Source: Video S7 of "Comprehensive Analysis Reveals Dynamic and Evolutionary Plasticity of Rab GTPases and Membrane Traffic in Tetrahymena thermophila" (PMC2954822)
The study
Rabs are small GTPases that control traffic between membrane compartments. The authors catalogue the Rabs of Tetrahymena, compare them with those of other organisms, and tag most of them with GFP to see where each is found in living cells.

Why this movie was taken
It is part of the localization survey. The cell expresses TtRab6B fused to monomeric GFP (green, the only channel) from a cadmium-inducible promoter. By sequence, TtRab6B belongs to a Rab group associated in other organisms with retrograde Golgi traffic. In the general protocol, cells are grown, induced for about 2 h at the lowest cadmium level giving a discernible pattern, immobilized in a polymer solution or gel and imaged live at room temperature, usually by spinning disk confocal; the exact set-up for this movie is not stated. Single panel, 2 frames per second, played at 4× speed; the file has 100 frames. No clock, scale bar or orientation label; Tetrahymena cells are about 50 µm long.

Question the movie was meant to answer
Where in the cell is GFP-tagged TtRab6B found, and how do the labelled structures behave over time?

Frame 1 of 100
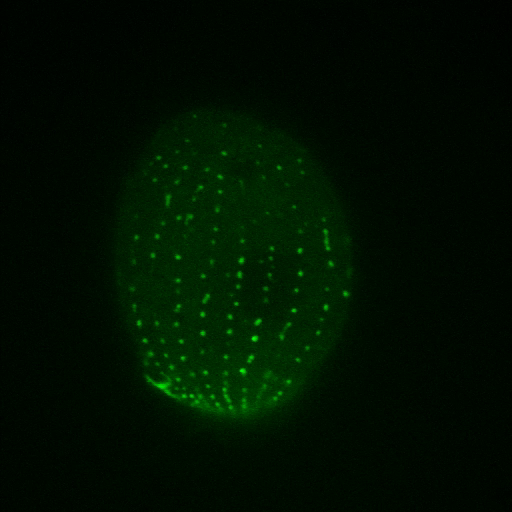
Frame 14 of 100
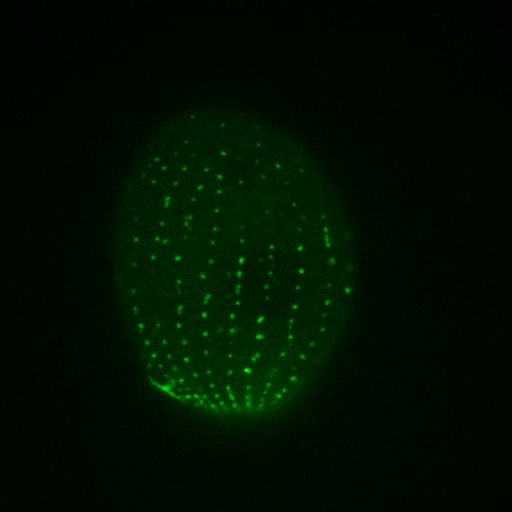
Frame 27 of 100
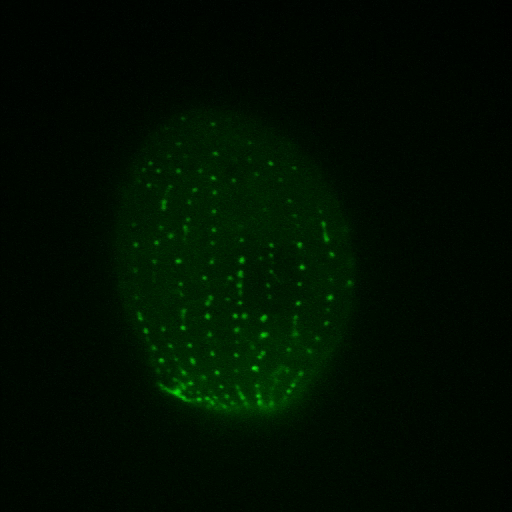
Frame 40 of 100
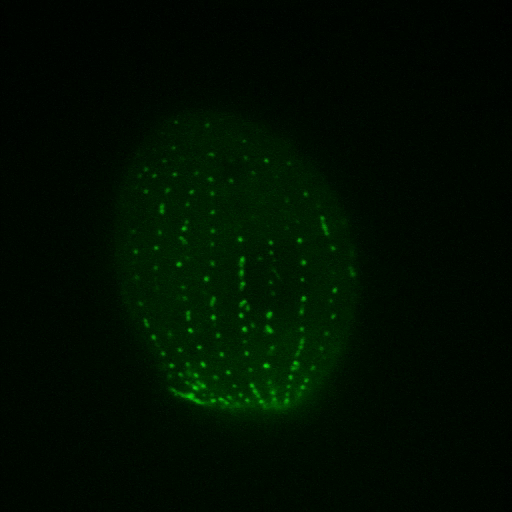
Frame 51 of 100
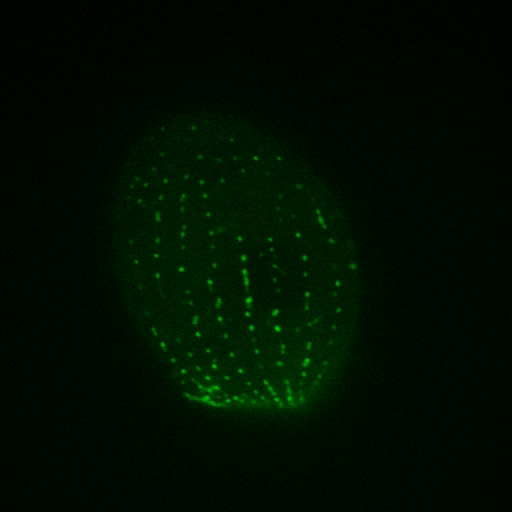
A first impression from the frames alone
Two rows stop at a nearly bare patch, which may be the oral region and could orient the cell. Frames: the central row and the row beside it end well short of the sparse pole, and an area with few puncta lies beyond them, while rows on one flank continue further. Established knowledge: in Tetrahymena the postoral ciliary rows begin behind the oral apparatus, which lies near the anterior end. The contractile vacuole pores are posterior, on a meridian displaced to the cell's right of the oral one. Inference: if the bare patch is oral, the crowded pole is posterior, carriers leaving it move anteriorly, and the branched structure, several rows to one side, lies roughly where contractile vacuole pores would be. The notes left the orientation open. The optical section may instead pass below the cortex here.

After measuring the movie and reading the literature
Thin patch is posterior, not the mouth
In the one Tetrahymena cell filmed, a thinly labelled patch beyond two rows of spots is real but partial and changeable, and because the paper places the crowded end at the cell's front, the patch lies in the rear half and is very unlikely to be the mouth.

The first reader saw two rows of TtRab6B puncta end at a nearly bare patch, proposed that it might be the oral region, and so suggested that the crowded pole is posterior. The film shows one cell, with no polarity marker and no z-stack, so polarity and focus cannot be tested directly in it.

The patch exists in weakened form. With the cell's rotation removed, an area a quarter to just under half of the length from the sparse pole holds roughly half, or fewer, of the bright puncta found on its left. The contrast with its right flank is smaller, and nearly disappears when dim puncta are counted.

The rows do not simply stop. The central row fades and a punctum continues its line about 44 px on, roughly 7 µm if the cell is 50 µm long. The neighbouring row has one punctum inside the patch and three beyond it. Assigning these to the same rows is a judgement by eye, and no carrier was seen crossing the whole gap. The gap also changes: it is the cell's largest in four of seven time samples, and by the end no larger than another. A fixed mouth should not open and close like this over 50 seconds.

Is it more than chance? When puncta stay in their approximate rows and only their spacings are shuffled, the hole is unexceptional in 21 of 21 tests, with a lowest p of 0.087. The tests share one cell, so this is absence of evidence for a special region, not proof of chance.

The reader's anatomical premises are sound: two postoral rows end behind an anterior mouth, and contractile vacuole pores are posterior on the right. The polarity is contradicted. This movie's caption states irregular spacing and concentration in the cell anterior, and the supplementary figure says the same for five Golgi-type Rabs. Its TtRab6B panel, a z-projection, shows rows converging on one crowded pole and broken rows elsewhere. In another panel, a Rab with a basal-body-like pattern shows a mouth-like structure beside the converging pole. The patch is therefore most likely in the posterior half. The reader's further inferences, on carrier direction and on the branched structure lying near the pores, lose their basis.

Why puncta are thin there is untested. Irregular spacing is the simplest account. Defocus may contribute: a shadow, probably the macronucleus, lies alongside and some spots are broad, but others are sharp. A landmark excluding puncta remains possible but has no support. No other movie shows this fusion; the two opened carry oral label at the stated anterior.

The result is ordinary: irregular, anteriorly concentrated labelling that the paper already reports.

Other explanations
(1) Oral region with two postoral rows behind it: 0.02. For: two rows are affected, and wild type has two short postoral rows. Its position, about a third of the way from a pole, is not absurd beside roughly 20% for oral label in S6 and S1 (by eye). Against: the caption puts the crowd anterior; puncta lie inside and in line beyond; the gap changes within 50 s; no oral outline is seen.
(2) Focal plane off the cortex as the main cause: 0.2. For: a shadow, probably the macronucleus, lies next to the patch; some patch spots are broad (sigma 1.8-2.5 px) and the thinning is greatest for bright puncta, as defocus or truly dim puncta would both give. Against: other patch spots are sharp (1.4-1.7, against 1.7-1.9 elsewhere) and puncta over the shadow are sharp. Not decidable without a z-stack.
(3) Posterior landmark (cytoproct, contractile vacuole pores) excluding puncta: 0.04. A faint dark spot near (85,170) might be a contractile vacuole, but its contrast (0.12-0.26) showed no clear cycle. The null gives no need for an excluder.
The remaining 0.04 is unassigned.

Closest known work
Nearest: PMC2954822 (source; passages and figures opened). Same fusion; reports irregular spacing and anterior concentration, which contradicts the inferred polarity. Left over: only a measured local gap in one cell, not distinguishable from chance spacing, so nothing of substance is new.
PMC12151471 (passages opened): oral apparatus anterior, two postoral rows ending posterior to it, contractile vacuole pores usually near rows +4 and +5 on the right. Supports the reader's anatomical premises; concerns basal bodies, not Rab puncta.
PMC10565251 (passages opened): anterior oral apparatus and apical crown; posterior pores and cytoproct.
PMC4719566 (passages opened): the apical crown marks the anterior start of ciliary rows.
Searches found no closer paper.

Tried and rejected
Contractile vacuole cycling of the dark spot as an independent polarity marker: no interpretable cycle. Largest-empty-disc tests: unconstrained null p 0.40-1.0, row-preserving null lowest p 0.087 of 21. Spot width as a focus test: mixed, few spots. Time projections for carriers crossing the patch: carriers reach its edge on the central row (frames 51-100), no clear full crossing seen; this would have been the strongest sign of continuous tracks and is missing. Not possible: polarity marker, mirror state, z-stack, a second TtRab6B movie.

